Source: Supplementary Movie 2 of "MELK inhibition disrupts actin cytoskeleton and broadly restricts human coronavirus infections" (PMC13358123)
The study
The authors ask whether MELK, a host cell kinase, has a role in infection by several human coronaviruses, and use the MELK inhibitor OTSSP167 to test whether MELK affects filamentous actin (F-actin).

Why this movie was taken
It is the vehicle control (DMSO, no inhibitor) for the live imaging. Uninfected human Huh7 liver-derived cells were labelled with SiR-actin, a far-red fluorogenic F-actin probe, and filmed by confocal microscopy (63x oil). This is not the raw fluorescence but a software rendering: arivis Vision 4D traced filamentous structures, drawn here as lines on white. The paper does not explain the line colours; they probably only separate one traced object from another. Single panel; cell outlines and nuclei are not shown. The methods give one image every 2 min for 3 h (the results text says 4 h). No clock or scale bar is visible.

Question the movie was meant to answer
In control cells, what do the traced F-actin structures do over time in number, length and position?

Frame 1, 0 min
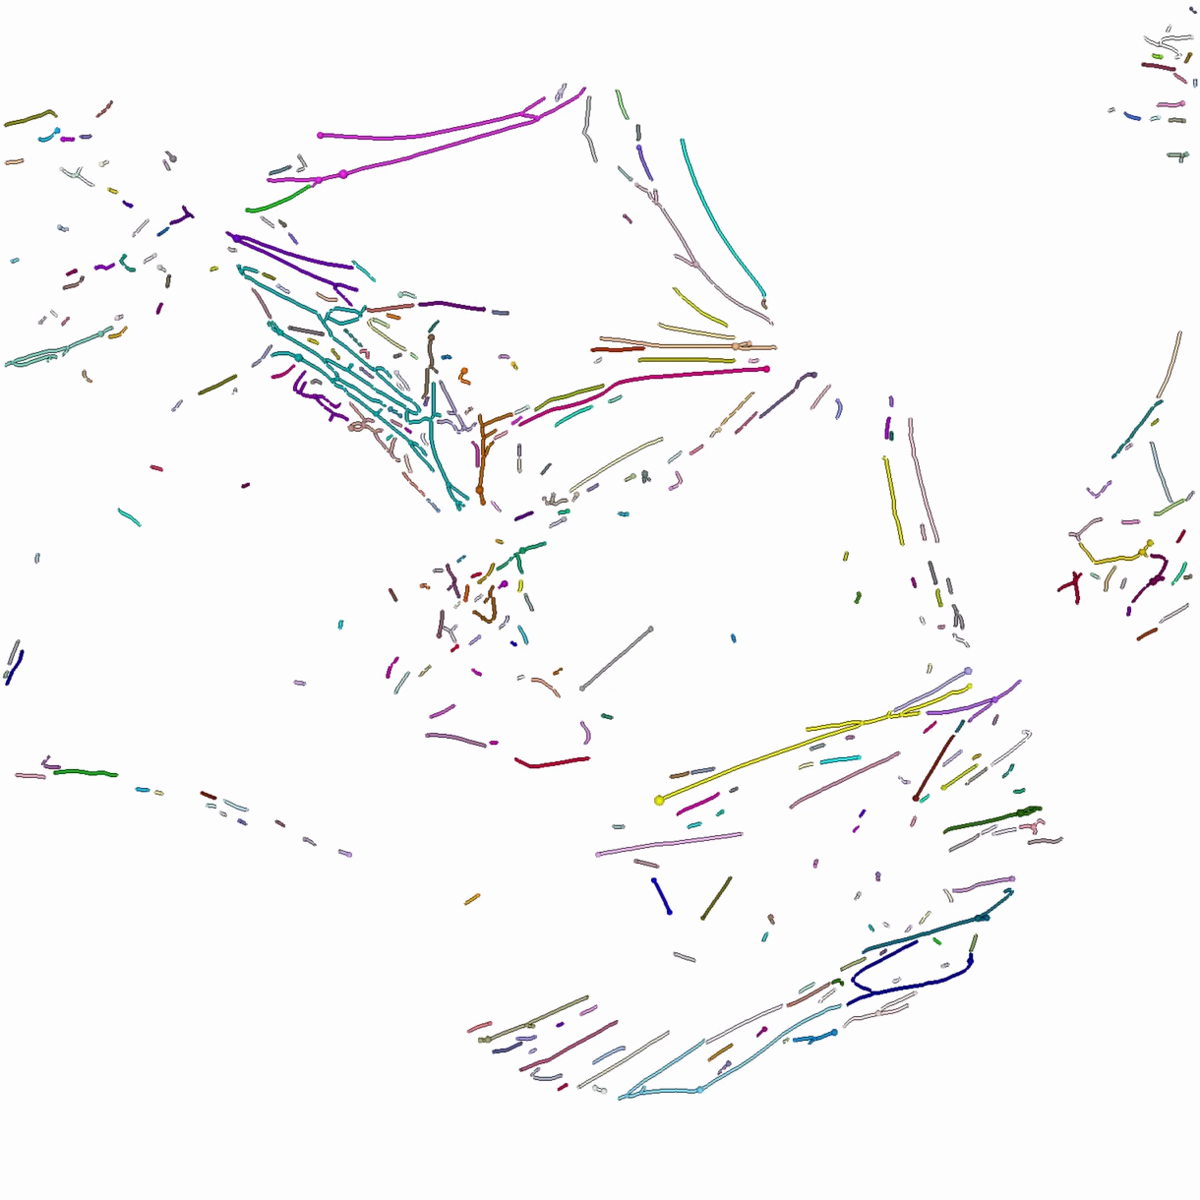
These Huh7 cells are held in shape by F-actin: actin monomers polymerise into filaments, which crosslinkers such as α-actinin and the motor myosin II gather into contractile bundles, usually anchored at focal adhesions or cell-cell junctions. In cells generally, formins and Arp2/3 build filaments while cofilin severs them, so a bundle can persist while its actin is exchanged. SiR-actin labels polymerised actin, and each traced line is probably a bundle, since single filaments lie below confocal resolution. This DMSO film sets the baseline turnover against which OTSSP167 will be judged; the probe derives from the filament stabiliser jasplakinolide, and SiR-actin slowed migration of HeLa cells (PMC12684325), so it may itself slow that turnover somewhat.

The cells start in different states. The upper cell is framed by long, gently bowed bundles that follow its edges and meet at adhesive corners, with a dense branched array along its lower-left side; the unrendered film of the same field shows that the empty area they enclose is its interior and nucleus. The lower-right cell carries aligned parallel fibres. The middle cell between them has few bundles, about 190 µm of traced length against some 400-490 µm in each neighbour, mostly short pieces. One frame cannot show turnover.

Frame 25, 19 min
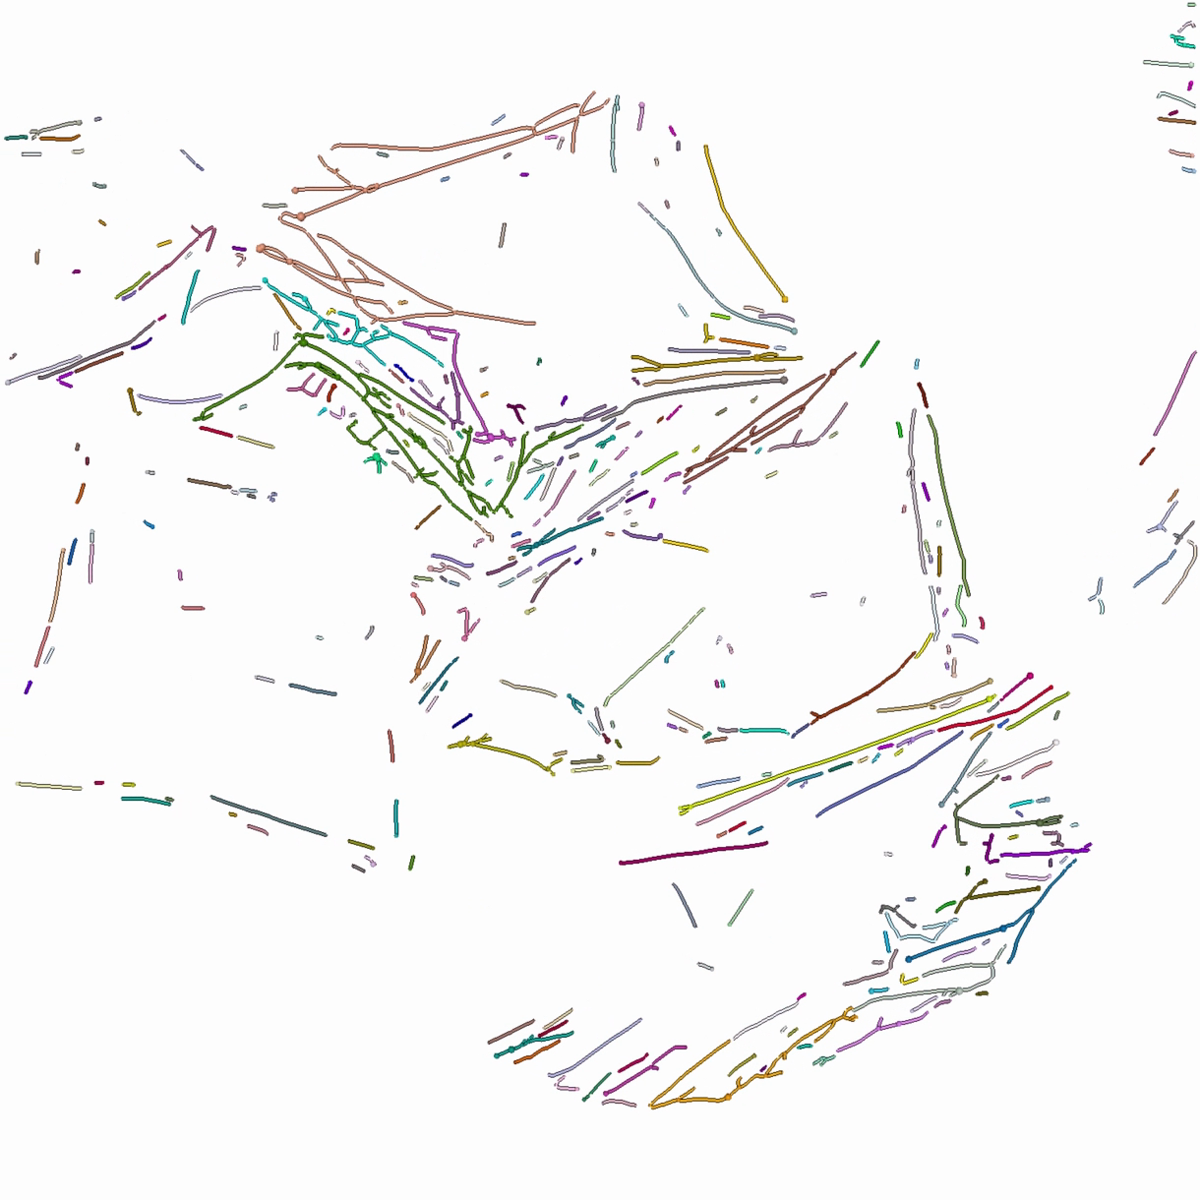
The control cells keep their main F-actin scaffold while building new bundles, above all in the middle cell. The long upper bundles, the dense branched array and the lone diagonal fibre all persist for 19 min; everything shifts together by nearly 3 µm, so this is stage drift rather than migration.

The middle cell roughly doubles its traced length, from about 190 to 400 µm. At its upper corner on the right, scattered short pieces become continuous fibres fanning inward by about 10 min, and more parallel ones join them by 19 min. The paired bundles below lengthen, and from 10 min a curved bundle links their lower end with the oblique array, perhaps a cell edge coming under tension. The small cluster of branched pieces at this cell's opposite pole thins out and is replaced by bundles along the edge. Across the field the number of traces hardly changes while their total length grows by about a third, so pieces mainly lengthen and join.

Formin-driven polymerisation and myosin II alignment could produce this in minutes. Rising SiR-actin uptake could also lift dim fibres above threshold, but in the unrendered film the background of neighbouring cells stays level, so uptake alone is a poor explanation.

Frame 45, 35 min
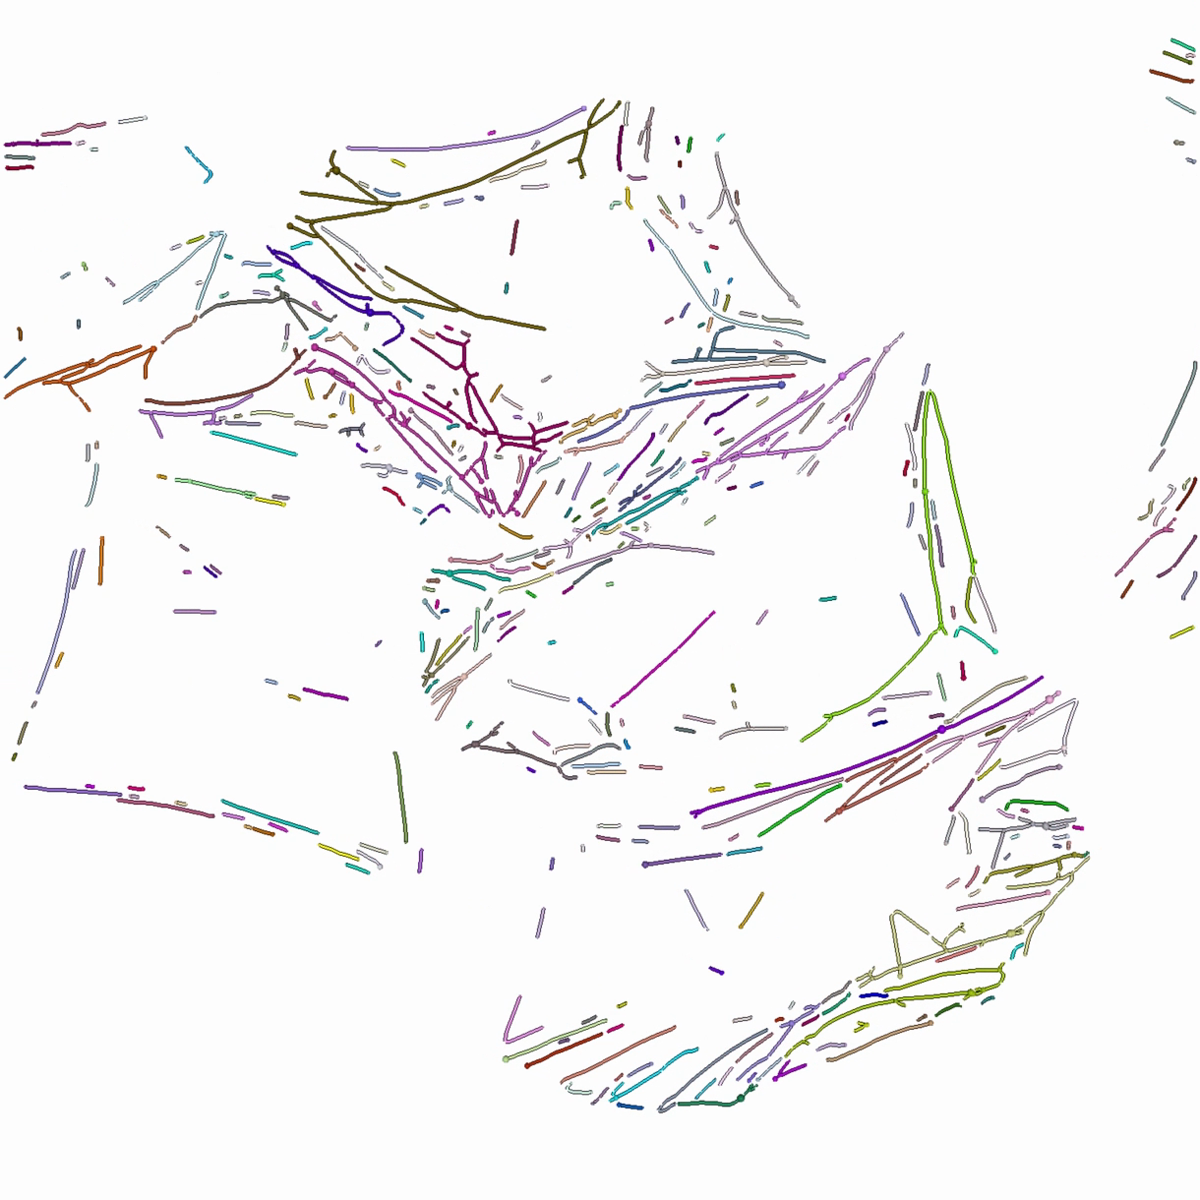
The control cells go on assembling bundles while turning over their fine F-actin. The long upper bundles, the lone diagonal fibre, the right-hand pair and the curved bundle below it all persist, sliding slightly together as before.

The middle cell is still building fastest, reaching about 550 µm of traced length. Its oblique bundles multiply along one direction, and a fibre below the array joins it as a longer strand. In the left cell, two collinear pieces on the right side become one fibre by about 30 min and stay joined, and the lower edge bundle becomes more continuous. The short parallel bundles at the lowest cell's left end lengthen. Meanwhile the fine mesh between the upper bundles and the dense array breaks into shorter pieces, as does a continuous bundle along the lowest cell's lower edge.

End-to-end joining under myosin II tension, with cofilin-assisted loss of slack filaments, could explain this mix. Rising SiR-actin uptake alone would not produce the losses, although focus or thresholding might. Branch connections flicker between frames, so I would not read them as real crosslinks forming.

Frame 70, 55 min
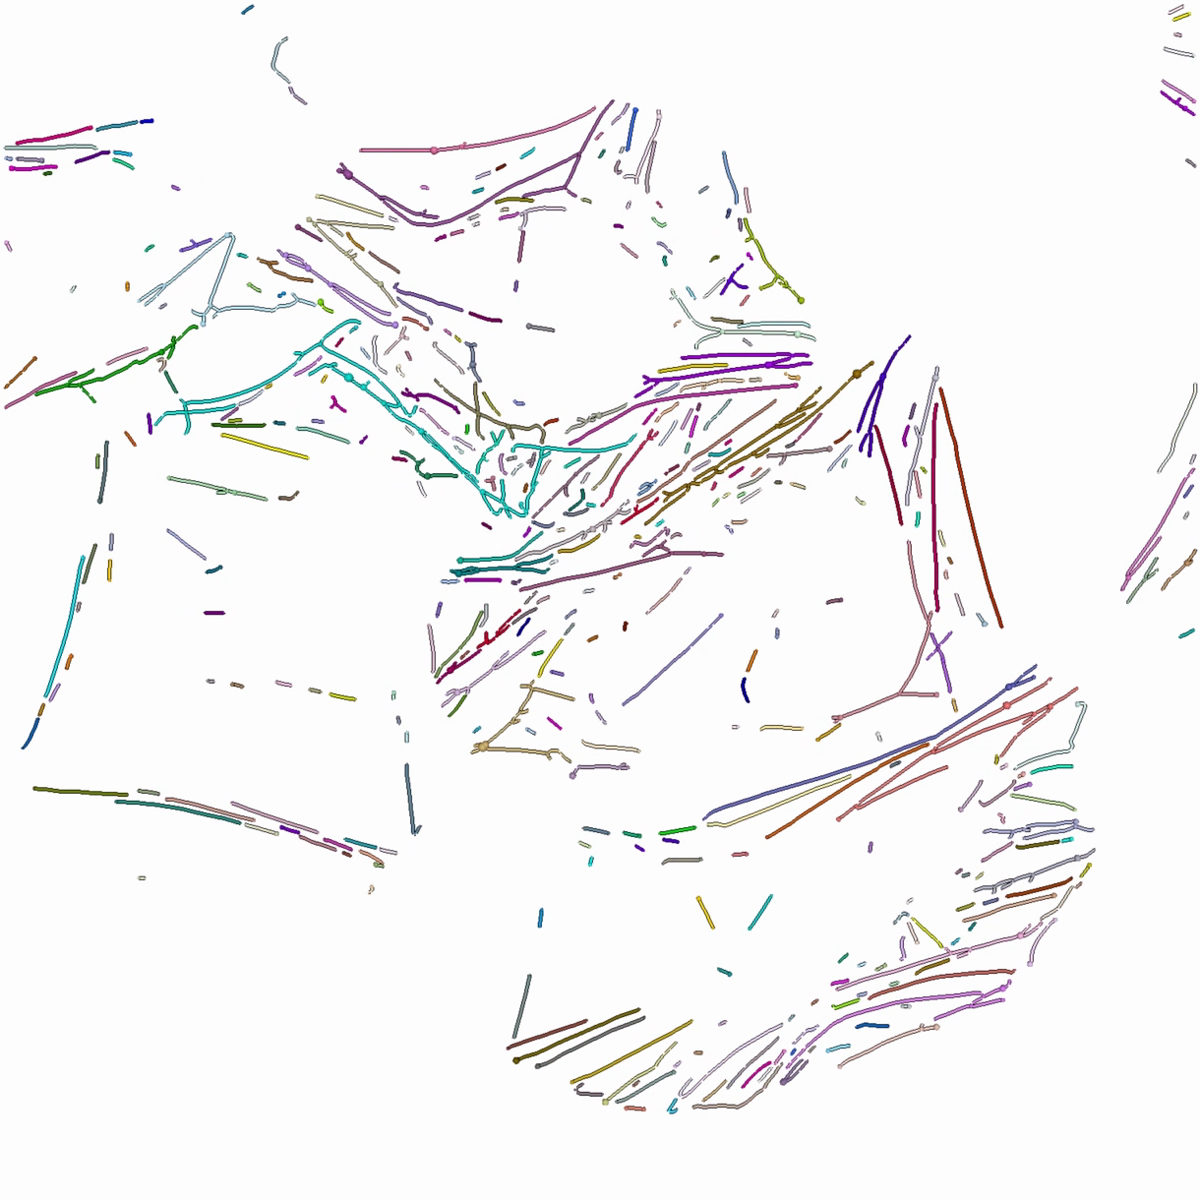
The control cells now remodel long bundles of the upper cell as well as fine F-actin, while net assembly levels off: total traced length stops rising at about 40 min, near 2.2 mm. The long lower-left strand bordering the upper trace-free area splits around 45 min and is in short pieces by 55 min. Across that area, the concave bundle breaks from about 49 min and loses its upper arm, while its lower horizontal part remains. The bundle beneath the topmost one sags inward, and short upright pieces below the upper corner begin to lengthen.

Loss is local: the topmost bundle, lone diagonal fibre and lower arc persist. Below the eroding strands, the parallel and oblique bundles become longer and more continuous, and from about 49 min one side of the dense array is traced as a nearly unbroken strand.

The cells are probably shifting tension between bundles. In U2OS cells, ADF/cofilin removes non-contractile bundles as tensed ones mature (PMC4714978), and the same sorting could act here. In the unrendered film the lost upper arm fades into fine curved fibres around the nucleus, so this is a real reorganisation rather than a tracing gap.

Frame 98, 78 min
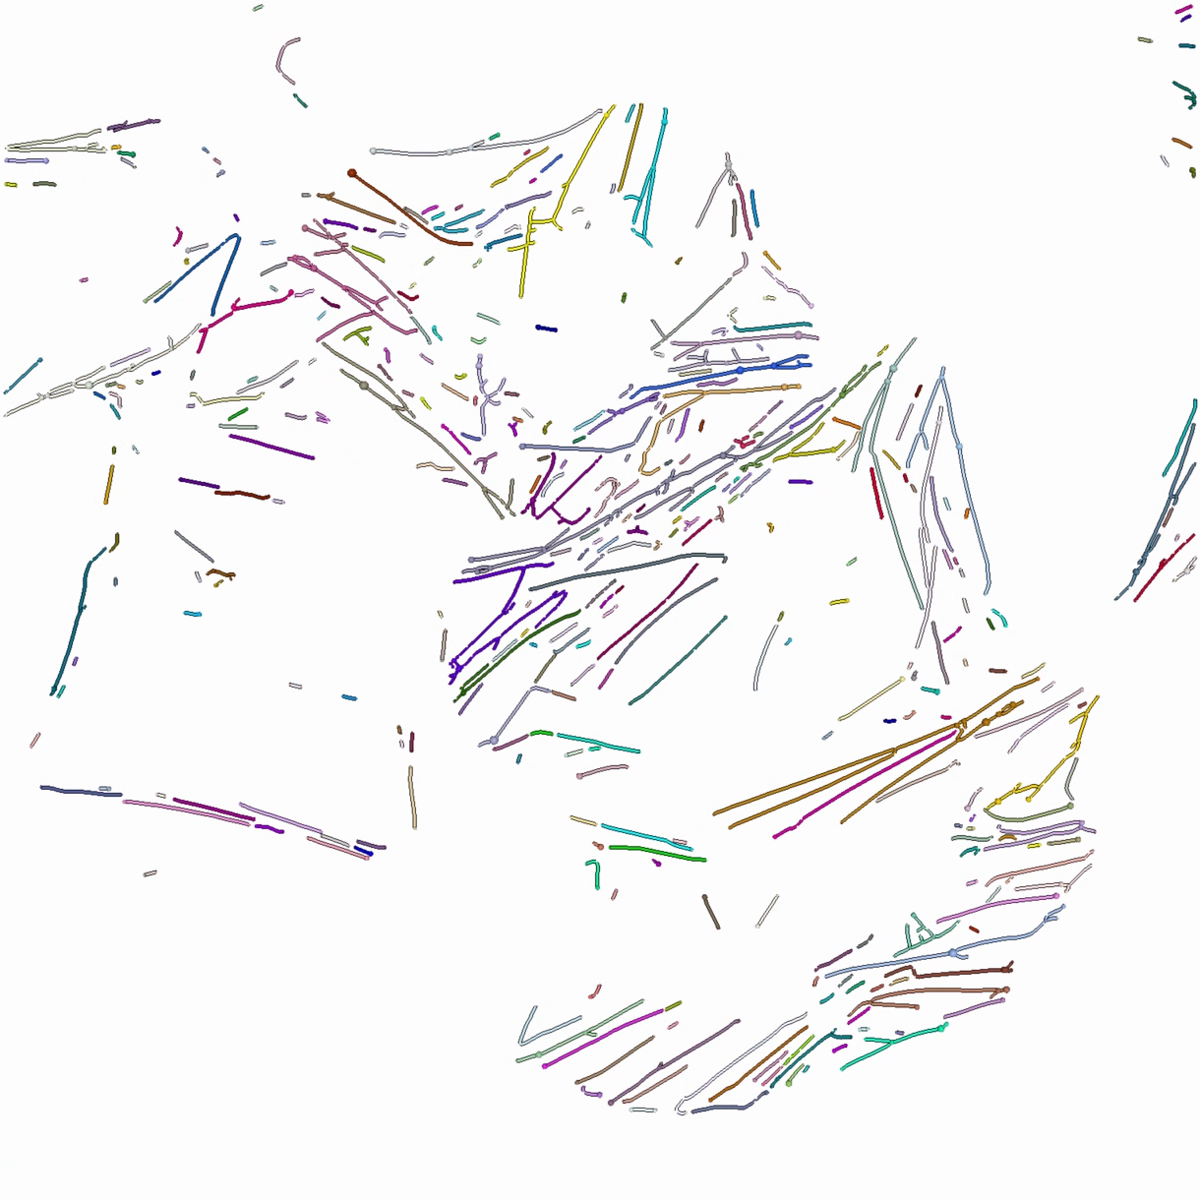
The control cells reinforce aligned bundles in the middle cell, while the upper cell starts to replace edge bundles with upright ones pointing inward. The central oblique array joins into near-continuous strands from about 59 min, and these remain to 78 min. Beside the lone diagonal fibre, new parallel fibres appear from 63 min and lengthen. In the lowest cell, short pieces become two longer strands by 74-78 min.

Below the upper corner, upright bundles that were short pieces are now distinct, the longest exceeding 10 µm. The bowed bundle beneath the topmost one breaks mid-span around 67-71 min, and its corner end survives as one of these uprights, while the topmost bundle holds. The inner strands of the dense array fragment, though its outer side persists as one strand. The curved bundle below the right-hand pair keeps its lower arm; only its link to the pair is untraced from about 70 min, and a faint fibre still bridges it in the unrendered film.

In U2OS cells, bundles of this kind grow by actin polymerisation at focal adhesions (PMC4714978), which may be happening at this corner. Breakage of the bowed bundle could be mechanical rupture or cofilin severing; traces cannot separate these.

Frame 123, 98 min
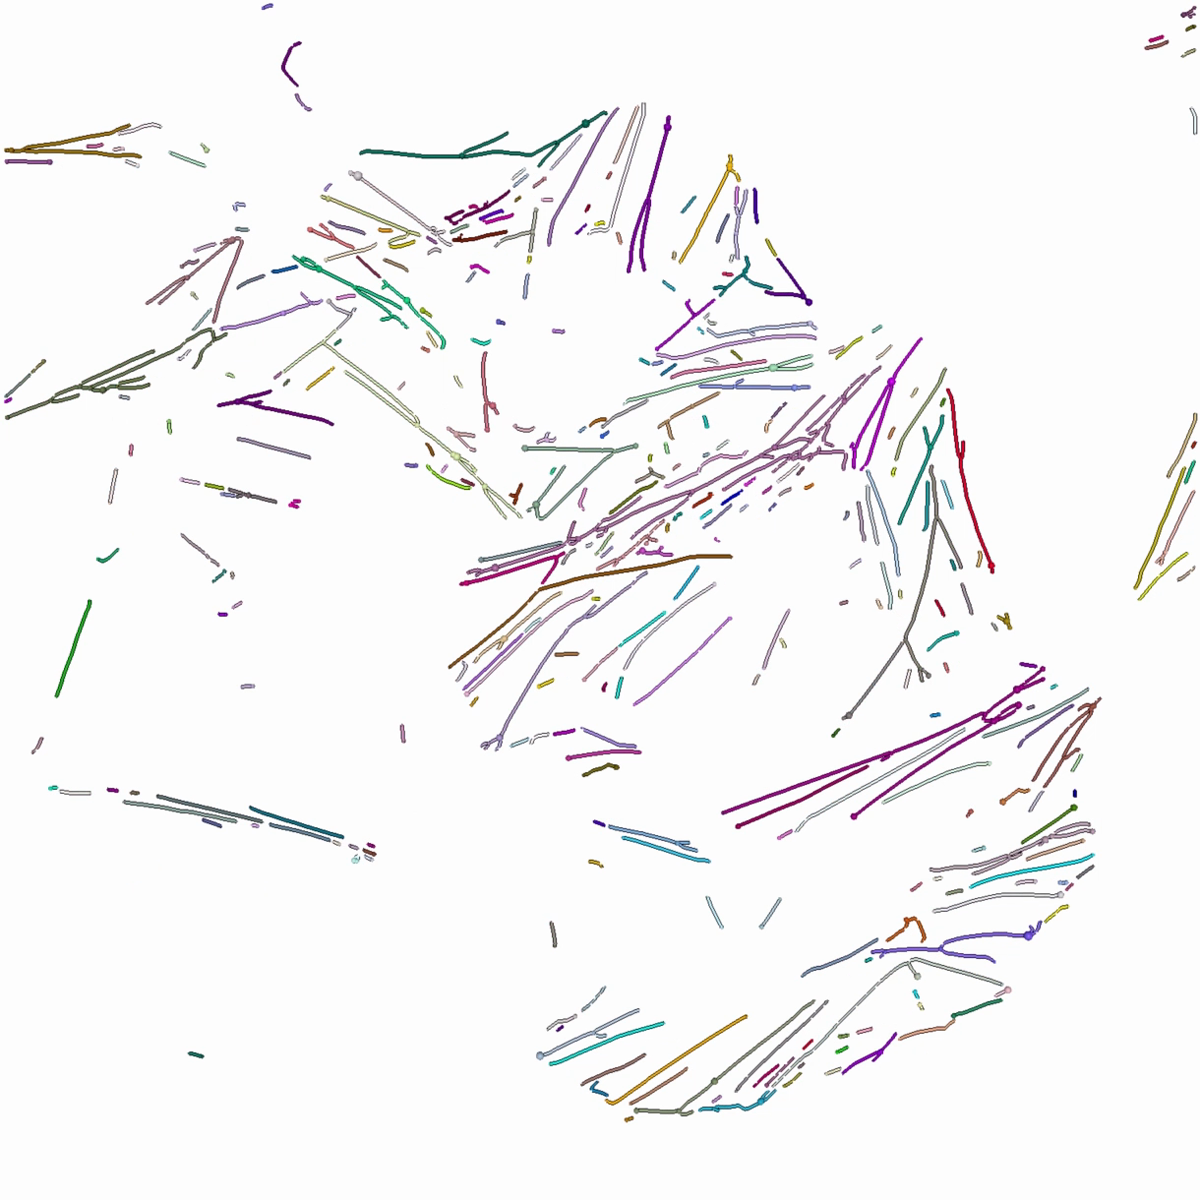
The control cells hold their total F-actin array steady, near 2.1 mm of traced length, while the upper cell extends its inward-pointing bundles. The topmost bundle, the stacked parallel bundles, the central oblique strands and the fibres beside the lone diagonal one all last through 98 min, presumably by continued myosin II tension and anchorage.

The upright bundles below the upper corner grow from about 44 to 67 µm in total, the longest from about 11 to 17 µm, with their outer tips fixed at the cell edge. Growth on fixed anchors fits polymerisation at focal adhesions, though no adhesion marker is present. Most of the dense array beside them has gone, leaving a few strands.

Other changes are weaker evidence. The isolated left-side fibre shortens in the traces from its upper end, and a short upright bundle near the lower-left strands disappears at about 92 min, but both fibres remain visible in the unrendered film, so the tracing lost them. The inner member of the right-hand pair breaks into pieces by 98 min. Below that pair, the link to the curved strand is traced again from about 90-94 min; because its lower arm never went, this is a dim junction recrossing threshold rather than re-formation.

